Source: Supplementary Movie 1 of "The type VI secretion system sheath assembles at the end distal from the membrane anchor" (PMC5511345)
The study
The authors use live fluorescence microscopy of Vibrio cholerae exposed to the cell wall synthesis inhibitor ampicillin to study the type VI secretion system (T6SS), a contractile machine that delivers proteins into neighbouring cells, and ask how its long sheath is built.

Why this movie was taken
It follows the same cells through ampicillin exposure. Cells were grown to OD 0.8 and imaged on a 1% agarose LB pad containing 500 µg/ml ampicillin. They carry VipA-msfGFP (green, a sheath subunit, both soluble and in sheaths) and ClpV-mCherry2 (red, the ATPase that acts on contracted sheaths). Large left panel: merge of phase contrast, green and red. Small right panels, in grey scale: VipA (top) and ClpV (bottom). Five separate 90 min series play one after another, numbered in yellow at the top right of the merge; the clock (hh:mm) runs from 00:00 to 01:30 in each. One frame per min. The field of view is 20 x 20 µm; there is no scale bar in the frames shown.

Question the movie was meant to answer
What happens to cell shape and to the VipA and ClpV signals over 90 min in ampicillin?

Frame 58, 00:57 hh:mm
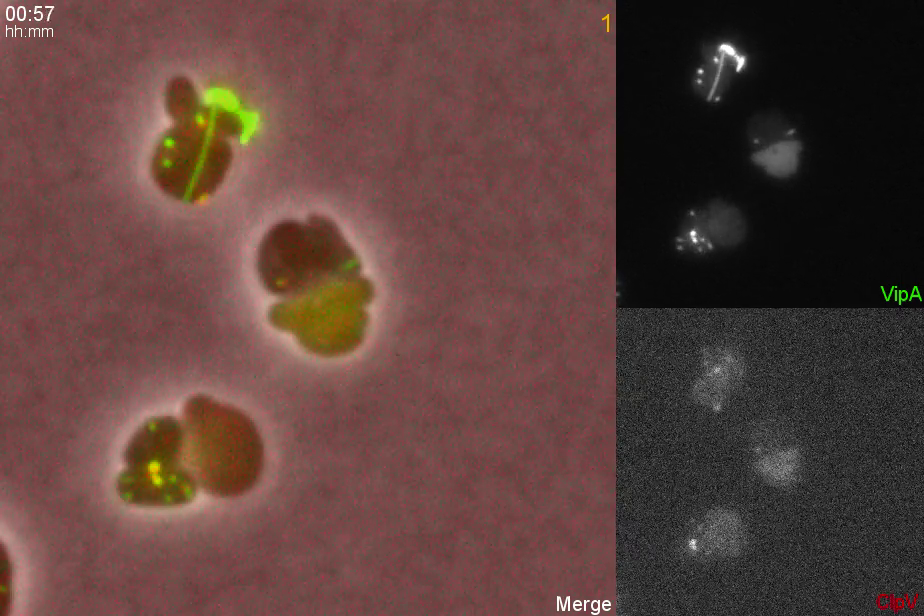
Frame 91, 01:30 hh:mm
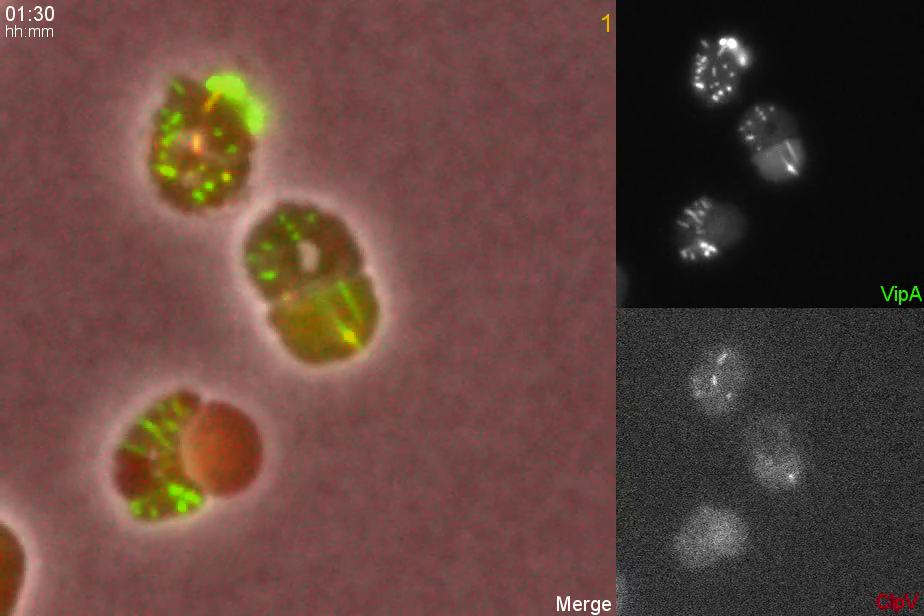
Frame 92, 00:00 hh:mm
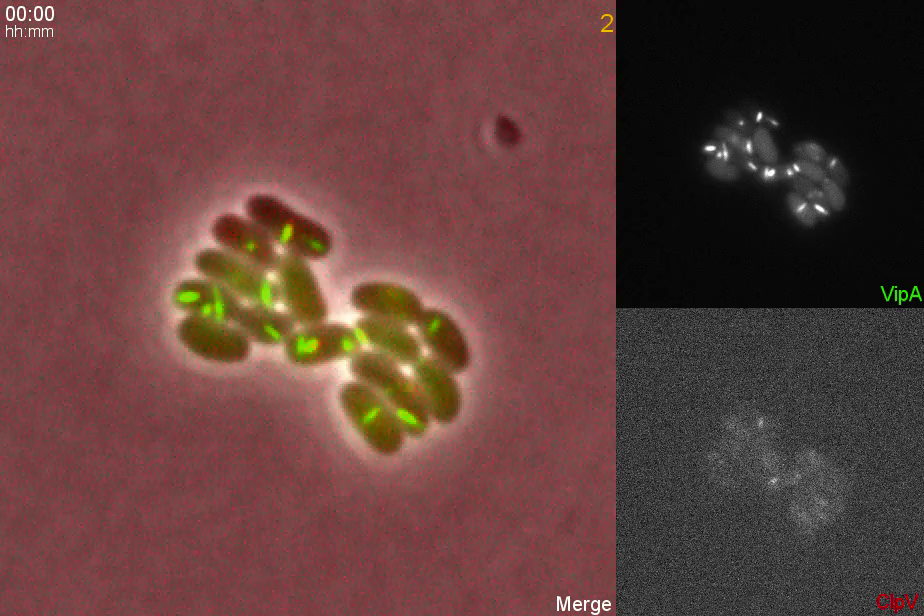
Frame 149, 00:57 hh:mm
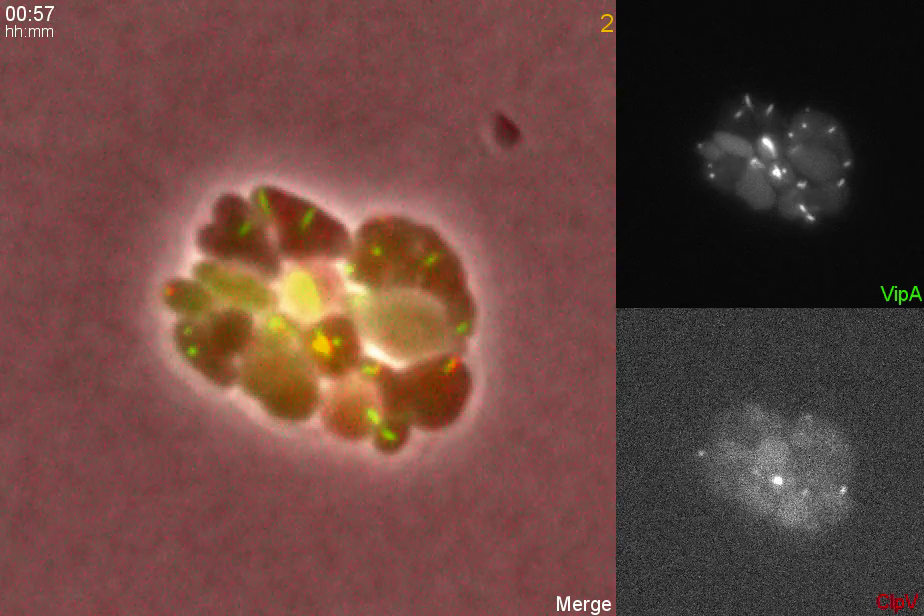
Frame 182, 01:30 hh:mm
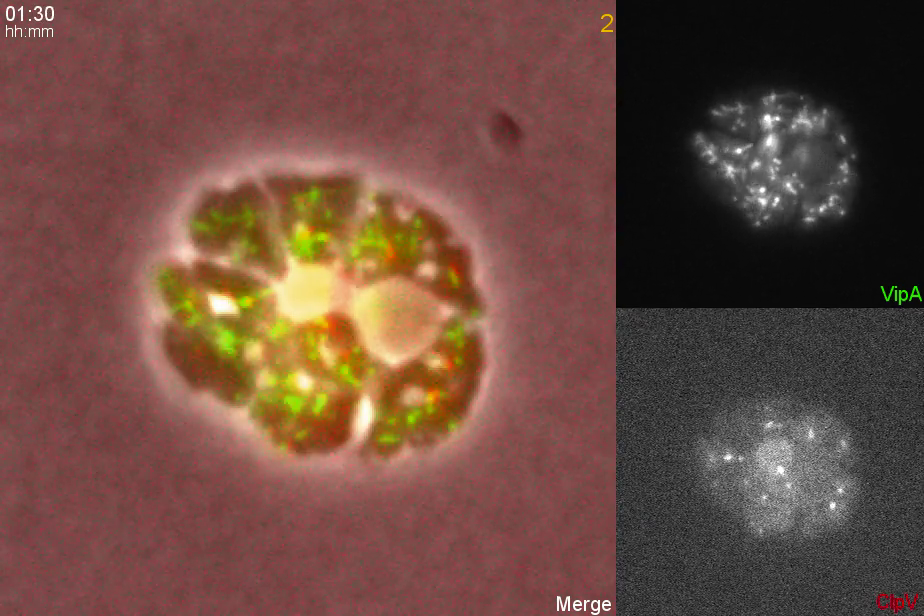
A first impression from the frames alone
Sheath length follows the available span of the swollen body, without an obvious fixed length. Seen: sheaths are about one cell width at the start of each series, but 2.5-3.5 µm after walls fail, often crossing the enlarged body. Many are replaced within a minute by ClpV-bound pieces about half as long or shorter, so the giant sheaths appear able to contract. Inference: no internal ruler caps length near 1 µm; growth continues until geometry, a stopping factor or subunit supply ends it. An end that keeps growing away from the anchor would fit, but minute frames do not show which end grows.

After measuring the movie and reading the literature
Longest secretion sheaths span ampicillin-swollen cells
When Vibrio cholerae cells swell in ampicillin, a minority of their secretion sheaths grow to about 2-3.5 µm, sometimes across the whole body, and most of these then contract; the source paper reports this itself, and in this movie most sheath signals stay short.

The type VI secretion sheath grows inward from an anchor in the envelope, contracts to fire, and is dismantled by ClpV. The first reader saw very long sheaths in ampicillin-swollen cells and inferred that available space, not a ruler, sets length.

First, what went against it. As a rule for all sheaths it fails in this movie. Among 745 elongated objects the median stays near 1 µm while the available chord grows from about 1.6 to 2.6 µm; 46% of 87 early objects but 12% of 255 late ones exceed 0.8 of their chord, and the correlation is weak (0.22; shuffled 0.11). Of three isolated cells, one has spanning sheaths and two do not. One-minute snapshots mix growing, full and contracted sheaths and touching cells inflate chords, so this does not refute a rule for fully extended sheaths.

The long sheaths themselves are real. I linked 27 structures above 2.0 µm, 24 of them from 60 min onward and present in all five series; the longest are about 3.2-3.6 µm. Of 25 with a following frame, 18 became at least a quarter shorter with ClpV present; in 13 of these ClpV clearly rose, while in 5 it was already high. Seven failed the test and five of 27 persisted for three frames or more, so some may be static. The cut-offs were chosen afterwards, and identity across one minute is inferred. By eye, three other movies show the same, with short sheaths in untreated rods.

The source paper states this as a main result. Its first Results section is 'Sheath length is limited by cell size': 0.85 to 2.63 µm, R2=0.91 with diameter, sheaths to 8.4 µm, and a contrast with phage tape measures. Only the longest sheath per cell was measured, which reconciles its tight line with my scatter. Contraction to 48.7% and growth at the far end, by the photobleaching the reader proposed, are also reported. Subunit supply is discussed there and by a reviewer. Supplementary Fig. 1a pictures 60 min spheroplasts with mainly short sheaths. Later work found TagA, which stops growth once the cell is crossed.

Seen here: lengths, shortening and ClpV. Untested here: which end grows, what stops it, and subunit supply. Conclusion: span is best read as an upper limit, as already published. A small qualification is left: late in swelling most sheath objects are short and numerous. Faster imaging that scores finished sheaths only would tell whether these stopped early.

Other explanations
1. Subunit supply is a second limit. For: more and shorter objects as cells grow; paper text and Fig. 4. Against: the paper's longest sheaths track diameter. Untested here. About 60%.
2. Long structures are static polymers. For: 5 of 27 persist at least 3 frames and 7 of 25 fail the contraction test; a series 3 sheath stays from about frame 248 to 265; the paper counts a minority of static cells. Against: 18 of 25 shorten with ClpV; at least one that persisted 6 frames (f358-363) then shortened with ClpV. About 10-25% of long structures.
3. Weak correlation is only sampling: snapshots mix growing, full, contracted, static and end-on sheaths. For: a 3 µm sheath needs about a minute or more at the paper's speeds (inference). Against: some cells lack a spanning sheath over many frames. About 60% as a contribution; not separable here.
4. Saturation or joined objects imitate long sheaths. For: two hits rejected, the detector joins neighbours. Against: straight profiles by eye. Below 5% overall.

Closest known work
PMC5511345 (source, opened): same organism, treatment, result and inference, and it performs the proposed photobleaching test. Nothing of the original finding is left as new; only the all-object measurement differs.
PMC6745524 (opened in passages): V. cholerae TagA blocks polymerization at the far membrane; without it sheaths over-extend and bend. Differs by mutant instead of swelling.
PMC7545191 (opened in passages): termination by TagA/TssM, pole-to-pole sheaths in mutants; differs by mutants and non-contractile sheaths.
PMC6450956 (abstract only): E. coli distal end attaches to the opposite side.

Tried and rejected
Frames 119-122 series 2 hits rejected: between cells, poor or no mask. Frame 156 hand profile failed on a curved sheath (half-max 0) and was not used. Longest-per-window r=-0.11 is not used to refute the paper because masks join cells and faint sheaths are missed. A threshold script returned nothing; a reduced one ran, with lengths that vary with threshold. f192 (2.18 µm at 9 min, no ClpV later) may be two joined objects. Bent sheaths not pursued: known for tagA mutants, and touching cells hide the path here.
Needed but not possible here: fate of finished sheaths at faster frame rate, bleach marks in this movie, and changed subunit levels.

